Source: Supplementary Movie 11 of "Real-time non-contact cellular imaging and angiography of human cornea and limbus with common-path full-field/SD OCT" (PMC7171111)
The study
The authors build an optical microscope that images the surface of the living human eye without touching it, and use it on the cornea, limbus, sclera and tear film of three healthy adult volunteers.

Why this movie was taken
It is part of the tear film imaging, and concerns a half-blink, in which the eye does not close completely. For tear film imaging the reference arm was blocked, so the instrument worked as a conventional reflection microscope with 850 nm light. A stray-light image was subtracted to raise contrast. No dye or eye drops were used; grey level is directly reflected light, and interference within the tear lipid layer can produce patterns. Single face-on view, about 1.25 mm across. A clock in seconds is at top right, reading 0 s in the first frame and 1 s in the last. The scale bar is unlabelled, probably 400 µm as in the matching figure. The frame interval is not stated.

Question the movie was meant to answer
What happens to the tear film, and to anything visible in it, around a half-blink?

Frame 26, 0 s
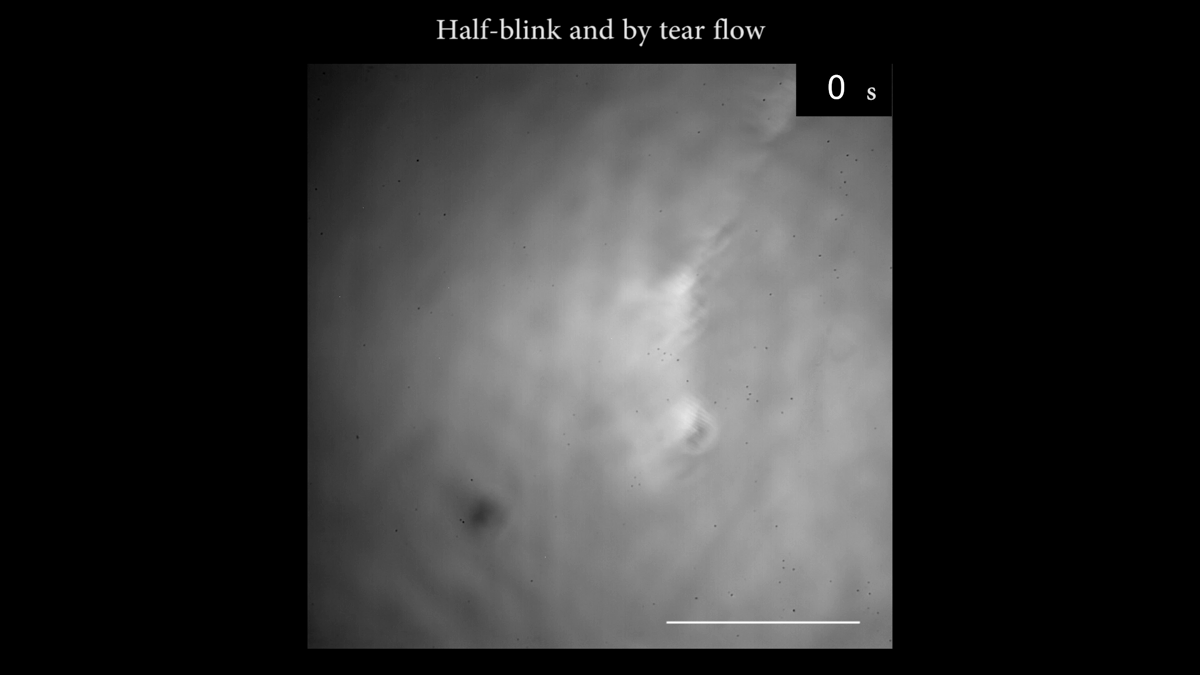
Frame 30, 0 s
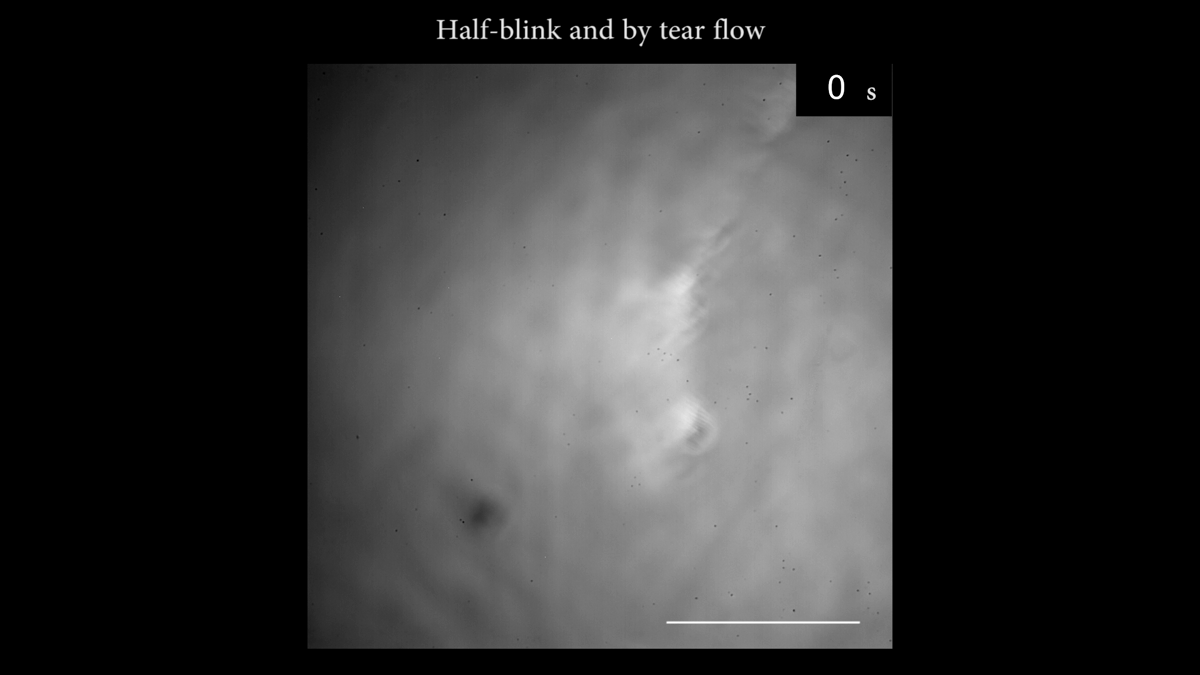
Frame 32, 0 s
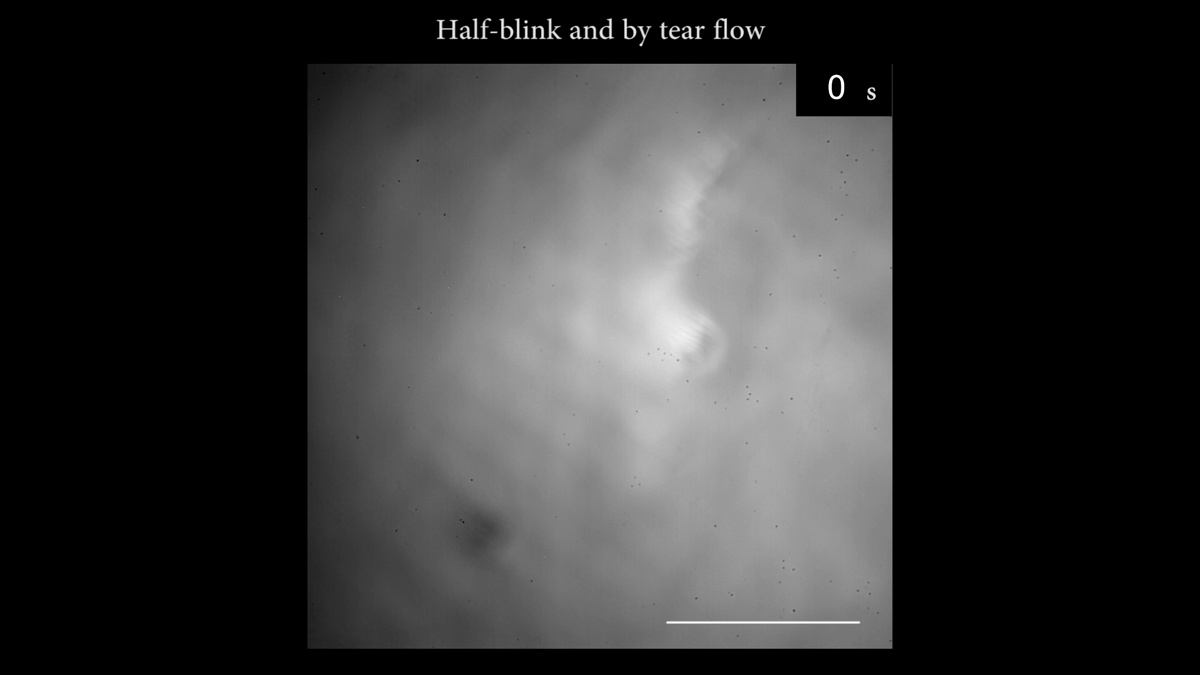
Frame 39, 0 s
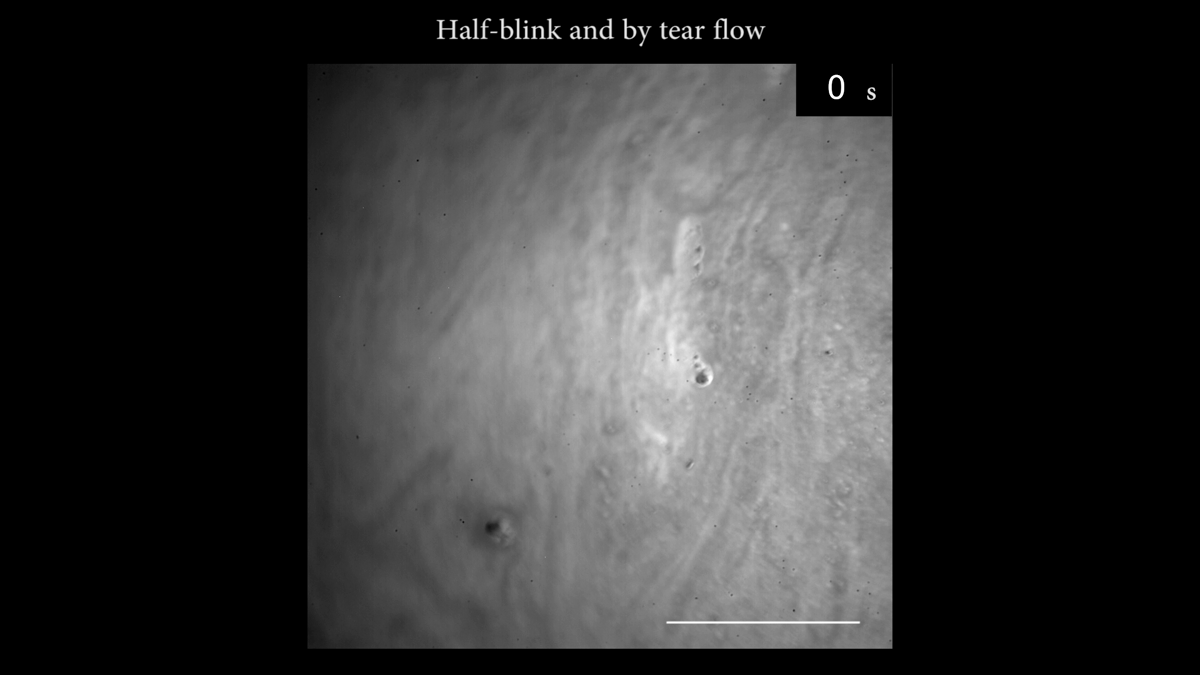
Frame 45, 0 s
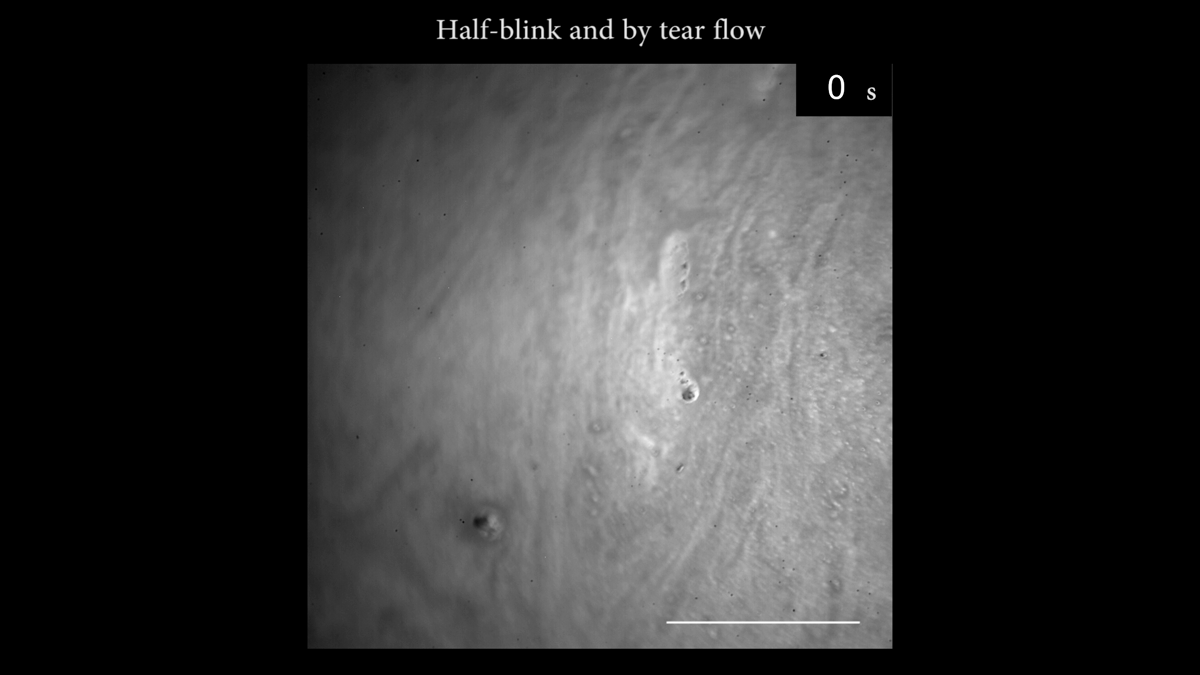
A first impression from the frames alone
A strip of tear film is displaced during the half-blink, then slides back and nearly restores its old arrangement. Seen: the strip jumps between the blurred exposures (frames 30 to 32). It lies far from its neighbours when focus returns (frame 39), then slides back over the rest of the movie, fast at first and slower later. The particle-to-rounded-body gap goes from about 450 µm to about 535 µm and back to about 450 µm. Known: after a full blink, tear lipid usually respreads by one-way flow driven by surface-tension gradients, and lipid films show some elasticity in the laboratory. Inference: a pattern that returns to its own starting arrangement looks more like viscoelastic recoil than ordinary spreading, so a half-blink may load the film without renewing it. The background does not mention recoil. Lid traction on the return stroke or reversed surface-tension gradients remain possible.

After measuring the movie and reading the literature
Half-blink shears tear film, which slides back
In the one half-blink filmed, the surface of the tear film was sheared by about a fifth of a millimetre and, within about a second, slid back to within roughly 20 micrometres of its old layout; what drove it back is untested.

What could not be tested comes first: the lid is out of view, no fixed corneal mark is visible, and there is one half-blink in one eye. The cause of the return is therefore untested.

The tear film surface carries droplets and debris that serve as natural markers. The movie holds 17 separate exposures about 0.1 s apart. Before the half-blink the markers move as a rigid sheet, to within 1.5-2.7 µm, while focus comes and goes. Blur and eye drift do not deform the pattern.

During the half-blink the pattern shears. By the first refocused exposure the droplet-lined strip sits about 190 µm higher relative to a particle on the left (by eye). The first reader saw a displaced strip; the displacement map shows the whole field deforming smoothly, with the strip as its crest.

Over the next second the shear undoes itself in one spatial pattern: eight of the nine other return steps match the reference step with correlation 0.82-0.96, and the last is near noise. Steps shrink from 21 to under 1 px, but the step into frame 70 is more than twice the one before. It has the same pattern as its neighbours, so either exposures are missing or the same driver pulled again. The slowing was therefore not steady.

The final layout is close to the first but not equal: mismatch reaches about 20 µm, and its pattern differs from that of the return (correlation 0.27). It looks like a small lasting distortion, not elastic ringing. 'Nearly restores' is fair.

That the same film survived is seen: frame 1 matches frame 101 at 483 points. That it recoiled elastically is inferred. Surface pressure, or the lid carrying the sheet out and back, would serve as well.

The contrast with full blinks is weaker than the reader supposed. In the paper's one full-blink movie, a particle pair, central patch and droplet row come back, distorted by about 150-300 µm (by eye; automatic matching was mostly unsuccessful). Fig. 7 shows particles from that movie before and after. One event of each kind cannot establish a difference between half and full blinks.

The paper says only that the film 'shifted'. Lipid motion decaying in about a second after a blink is well documented, and tear-lipid viscoelasticity is known in vitro. What is left as new is the measured, nearly complete return after one half-blink: a modest new case of a known kind.

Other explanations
Main driver of the return, shares of about 100%: surface-pressure (Marangoni) relaxation without shear elasticity about 40%; lid or meniscus carrying the sheet out and back about 30%; true in-plane shear elasticity about 20%; other about 10%. None was tested against another. Shear dominating area change inside the field (about 20% against 5%) does not settle it, because compression may lie outside the view.

Globe motion, corneal tilt or defocus: under 5% for the main effect. They leave the absolute direction unknown, but strong refocusing before the blink produces no shear.

The fast step 63-70: it has the same spatial pattern as the steps around it (0.96-0.98 with neighbours 51-57 and 57-63). That fits one or two missed exposures (about 45%) or a renewed pull by the same driver (about 45%); eye movement alone adds only a shared shift. Missed exposures on a strict early exponential do not fit: it predicts 4.7 then 3.2 px, measured 17.6 then 6.6. If exposures are missing, the return lasted longer than stated.

Tracking error on blurred frames 26 and 32 affects the peak size only.

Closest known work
Nearest opened: PMC7171111 (source): same movie; says the film shifted in a half-blink and shows particles persisting across a full blink. Left as new: the return, its single spatial pattern, its time course and the residual, in 1 event.

PMC13315710 (review, opened): lipid or particle motion after blinks decays in about 1 s; slow upward and horizontal drifts reported. Same: decaying movement of about 1 s. Differs: ordinary post-blink spreading; no return to a starting layout in the parts read.

PMC3961367 (simulation, opened in part): lipid-film folding in blink-like compression; not in the eye.

PMC6678947 (opened in part): tear-lipid film relaxation in a trough; dilatational and in vitro.

PMC3737109 (opened): incomplete blinking with thin lipid; no displacement data.

PMC6211479 and PMC13179590 (searched passages only): no reversible shift found.

From memory, unopened: blink-to-blink persistence and folding of lipid patterns, and a Voigt description of lipid spread. If right, the principle is already known.

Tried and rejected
Dense matching with a large search gave no output, probably a timeout, and was redone on a coarser grid. Strip bins at frames 26-39 are contaminated by mismatches and were not used; the 190 and 260 µm peaks rest on by-eye landmarks. Plain overshoot (elastic ringing) was rejected: the final mismatch has a different pattern from the return (0.27) and no reversal is seen. A plain skip along the early exponential was rejected for step 63-70. Defocus was rejected by the rigid pre-blink control. Automatic matching of Movie 10 before and after its blink agreed at only 27 of 238 grid points within 20 px, although the same method found 237 of 238 within that movie's pre-blink stretch; its 150-300 µm distortion is by eye from a few landmarks. Ten searches found no half-blink recoil paper, but they cover only open papers and mostly returned clinical ones.

